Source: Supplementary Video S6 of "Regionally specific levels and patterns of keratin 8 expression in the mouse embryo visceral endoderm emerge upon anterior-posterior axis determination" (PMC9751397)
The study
The authors use a knock-in reporter mouse, in which keratin 8 made from its own gene is fused to the yellow fluorescent protein eYFP (K8-eYFP), to record where this intermediate filament protein is found from the late blastocyst to gastrulation.

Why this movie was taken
It is the live recording for the E7.5 stage. One untreated, whole K8-eYFP embryo was dissected and kept in culture at 37°C. Yellow is K8-eYFP; there is no other marker. Each frame is a 3D reconstruction of an optical stack (the methods describe two-photon excitation; the legend says confocal). Single panel, 4 frames, one every 60 min, from 0 to 180 min on the printed clock. Scale bar 50 µm; the printed bar is shorter in the last frame than in the first, so sizes should be read against each frame's own bar. Embryo regions are not labelled in the frames.

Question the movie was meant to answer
How is keratin 8 distributed among the cells of the embryo at this stage, and does the distribution change over three hours?

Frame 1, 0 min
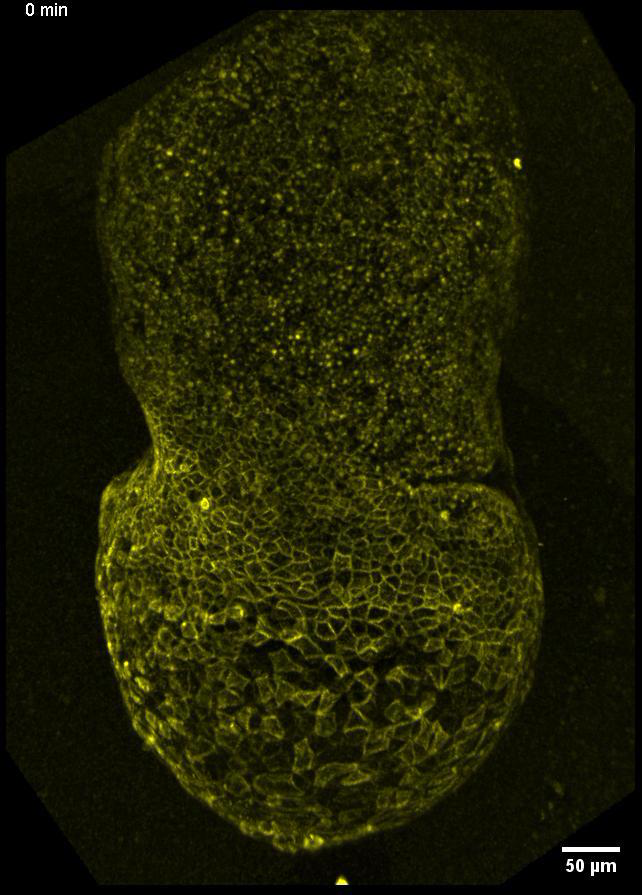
The K8-eYFP embryo at E7.5 is a gastrulating cup wrapped in a single outer layer of endoderm, with epiblast and newly formed mesoderm beneath it. Keratin 8 pairs with type I keratins such as K18 or K19 to build filaments that anchor at desmosomes, helping epithelia bear load. Because eYFP is fused to the endogenous protein, its signal reports both which cells contain K8 and where they place it.

The surface endoderm is already regionalised. Around the waist, probably near the embryonic-extraembryonic border, cells form a continuous honeycomb with K8 at their edges. Toward the distal tip, angular K8-rich cells stand alone or in small clusters, separated by K8-poor areas. From other work, definitive endoderm cells intercalate into the visceral endoderm at about this stage and disperse it; the mosaic fits that, with K8-rich cells perhaps visceral and the spaces perhaps filled by K8-low newcomers, but without a lineage marker this is a guess. The extraembryonic half shows mainly puncta of a few micrometres, which could be K8 at the apices of tall visceral endoderm cells or autofluorescent vacuole contents.

Hourly frames will test whether this pattern is stable or whether cells rearrange or change their K8 level.

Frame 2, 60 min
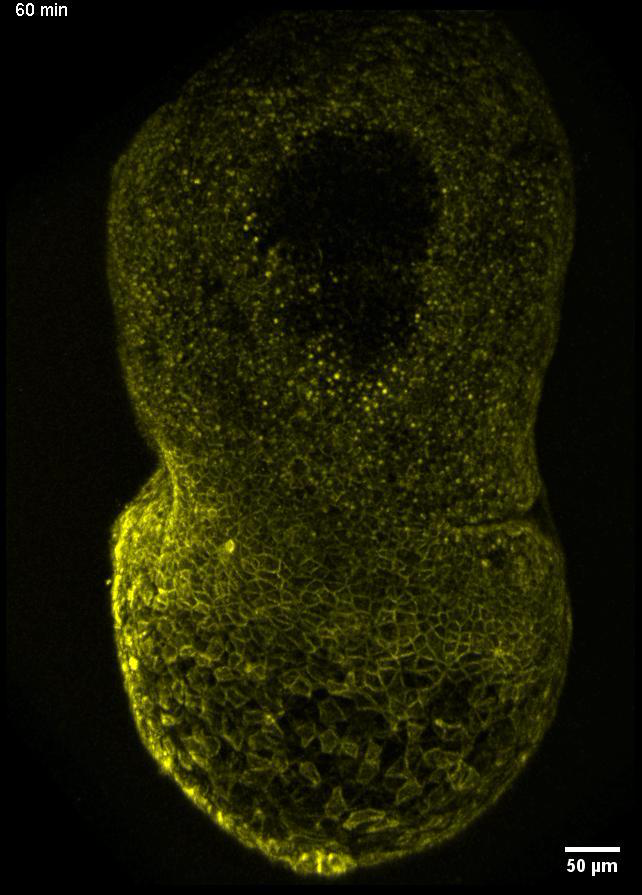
Over this hour the endoderm keeps its regional K8 pattern and its neighbours. The waist honeycomb persists, and a patch of distal K8-rich cells reappears in the same order with only small shifts between them. If K8-low cells are intercalating here, they do not visibly scatter these neighbours within an hour, and K8 neither spreads through the gaps nor vanishes from the outlined cells.

The extraembryonic surface enlarges: its puncta spread apart by about 13% in both directions against the scale bars, while the distal mosaic widens by about 8% and does not lengthen. Filling of the exocoelom, which expands during gastrulation (PMC3163621), could inflate this half, but tilt toward the viewer could enlarge it too.

The new dark oval there is probably not K8 loss: the most protruding surface seems to have left the imaged volume, exposing a nearly signal-free interior. That suggests the puncta belong to the outer endoderm, without settling whether they are K8 or autofluorescence.

The flank that was already brighter at its edge now stands out about three-fold over the embryo's face, and the tip is brighter. Cells there may have raised K8, but tilt of tissue seen edge-on could do the same.

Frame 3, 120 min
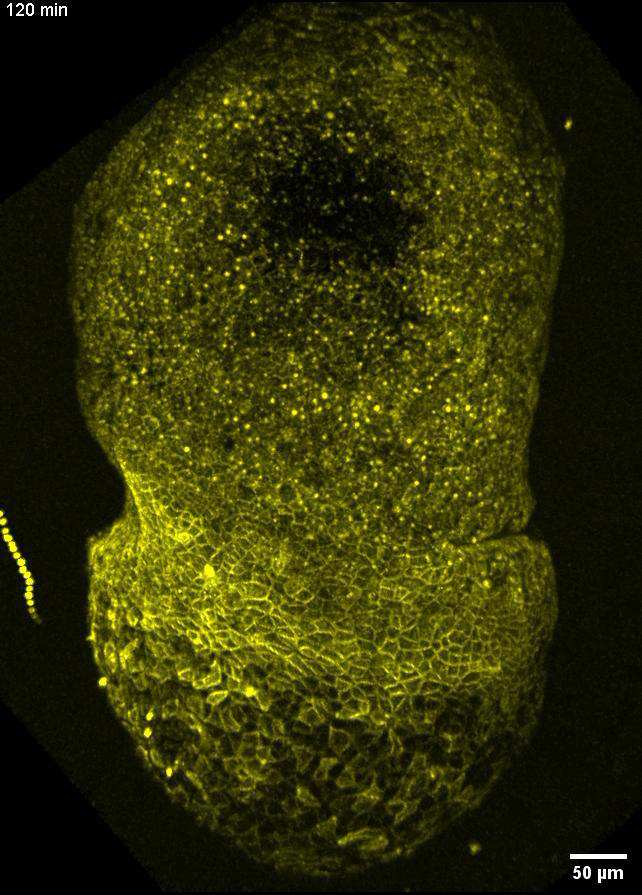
The honeycomb of endoderm at the waist now stands out as a continuous sheet, and on one flank its cells lie elongated in nearly parallel rows along the border with the distal mosaic, where they looked more even-sided an hour ago. This flank widens around the embryo by about 9% in the image with little change along the axis, while the other flank hardly changes. Tension could be stretching the cells while K8 filaments help carry the load, but the embryo also seems to roll, turning this flank toward the viewer.

The extraembryonic puncta spread apart again, by about 3 to 6% against the scale bars, while the distal mosaic shortens by about 5%. This fits inflation of the extraembryonic half or a tilt that foreshortens the tip.

Signal roughly doubles in the honeycomb and also in the punctate extraembryonic surface, but rises far less distally. A change shared by these two regions points to viewing depth or display as much as to higher K8.

The same distal K8-rich cells can still be followed, so the mosaic holds without marked dispersal. The bright flank edge and tip have lost prominence, which favours a viewing effect. A few compact bright bodies, perhaps dying cells or adherent debris, now lie on the distal flank. The extraembryonic dark area has partly refilled with puncta.

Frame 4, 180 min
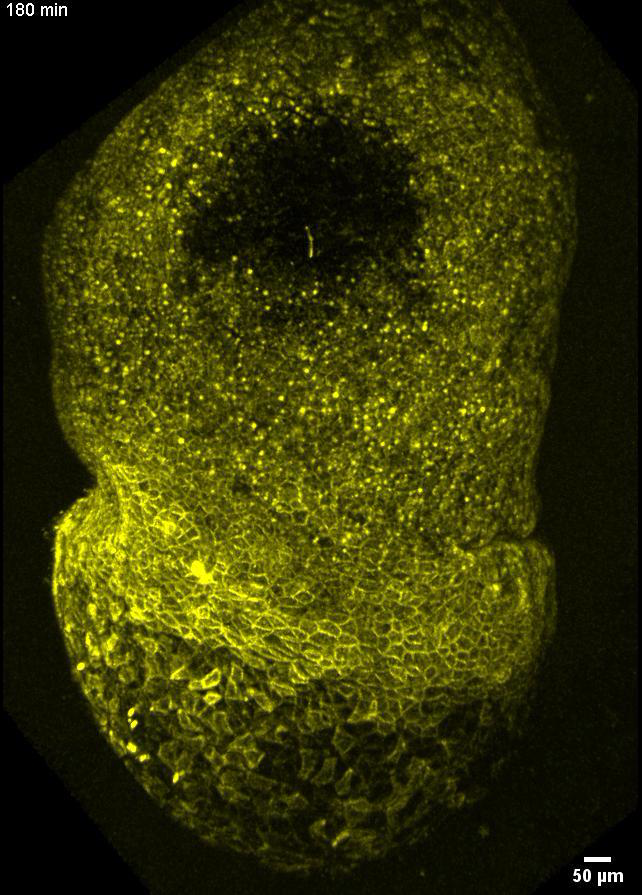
The endoderm ends the three hours with the same K8 map: a continuous honeycomb at the waist, a distal mosaic and a punctate extraembryonic surface. A small group of K8-outlined cells just distal to the border is still together, and a chain of neighbours farther distally keeps its order, so these cells have not dispersed. The group outshines the mosaic around it but has not gained on the nearby honeycomb, so K8 induction in it is not shown. Hourly sampling would miss brief exchanges, and slow intercalation remains possible.

The border cells remain elongated in parallel rows, and this flank widens by a further 10% or so in the image, making a passing distortion less likely. Sustained tension is plausible, but continued roll of the flank toward the viewer, or folding, could also shape them.

The extraembryonic surface again enlarges more than the distal mosaic, and its dark oval nearly doubles in area, consistent with a swelling or tilting wall leaving the imaged volume. Taken literally, the halved scale bar would mean every cell doubled in width within an hour, so I infer no absolute growth.

The bright spot in the honeycomb has become larger and two-lobed, and more compact bright bodies dot the distal flank. They may be rounded, dying cells or adherent debris; K8 alone cannot distinguish these.

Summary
The E7.5 embryo is wrapped in a single endodermal layer, where keratin 8 and its type I partners build filaments that, in epithelia generally, couple cells through desmosomes and help them bear load. At 0 min this layer is already regionalised. A continuous K8-outlined honeycomb surrounds the waist, probably near the embryonic-extraembryonic border; distally, angular K8-rich cells sit singly or in clusters among K8-poor areas, and the extraembryonic surface is punctate. This map persists to 180 min, and patches of distal cells can be followed from hour to hour without marked dispersal. The extraembryonic surface enlarges each hour, its puncta spreading in both directions by about 20 to 25% in the image over three hours, while the distal mosaic widens but shortens; swelling of this half, tilt, or both could do this. Cells on one flank of the honeycomb lie elongated in parallel rows along the mosaic border at 120 and 180 min, through stretching, folding or roll. From 120 min the honeycomb and extraembryonic surface brighten much more than the distal mosaic, and compact bright bodies appear on the distal flank. The flank and tip stand out at 60 min but less at 120 min, and the extraembryonic dark oval, first seen at 60 min, shrinks and widens again, so both probably reflect view or incomplete capture rather than K8 regulation.

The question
The movie answers partly. K8 lies mainly at the edges of surface endoderm cells: nearly every cell in the waist honeycomb, but only some distally. The 0 min frame shows this best, and all four frames repeat it, so the regional distribution is stable for three hours. Whether the extraembryonic puncta are K8 remains unclear. Changes in K8 amount cannot be judged: the brightening is uneven, but the honeycomb shares it with the puncta of unknown identity, background differs between frames and the view shifts. The 180 min scale bar conflicts with cell size, so absolute growth cannot be read from it. Without lineage or membrane markers, K8-low cells cannot be identified, and inner layers are not resolved well enough to be called K8-negative.

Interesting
First, the honeycomb gives way to the mosaic within a few cell diameters. This could be the limit of definitive endoderm intercalation into K8-rich visceral endoderm; Afp-GFP embryos show dispersed visceral endoderm over the embryonic half at E7.5 (PMC6629654). I am confident of the border but only moderately of its cause. An Afp-GFP visceral endoderm reporter crossed with a spectrally distinct K8 reporter, plus a membrane marker, imaged every 5 to 10 min, would test it.

Second, the extraembryonic surface enlarges while cells along one flank of the border widen by about 10% an hour in the image and align. Expansion of the exocoelom, known at this stage (PMC3163621), may stretch the border ring, with K8 helping it resist. Confidence is low, since tilt and roll could mimic both. Measuring areas and cell shapes on the true 3D surface, draining the cavity, laser-cutting junctions along and across the border, and repeating this in K8-null embryos would help.

Third, the extraembryonic puncta may be apical K8 or autofluorescent contents of the endoderm's large apical vacuoles (PMC6629654). I am confident they are superficial, but not of their identity. Unlabelled littermates, spectral imaging and K8 antibody staining would separate these.

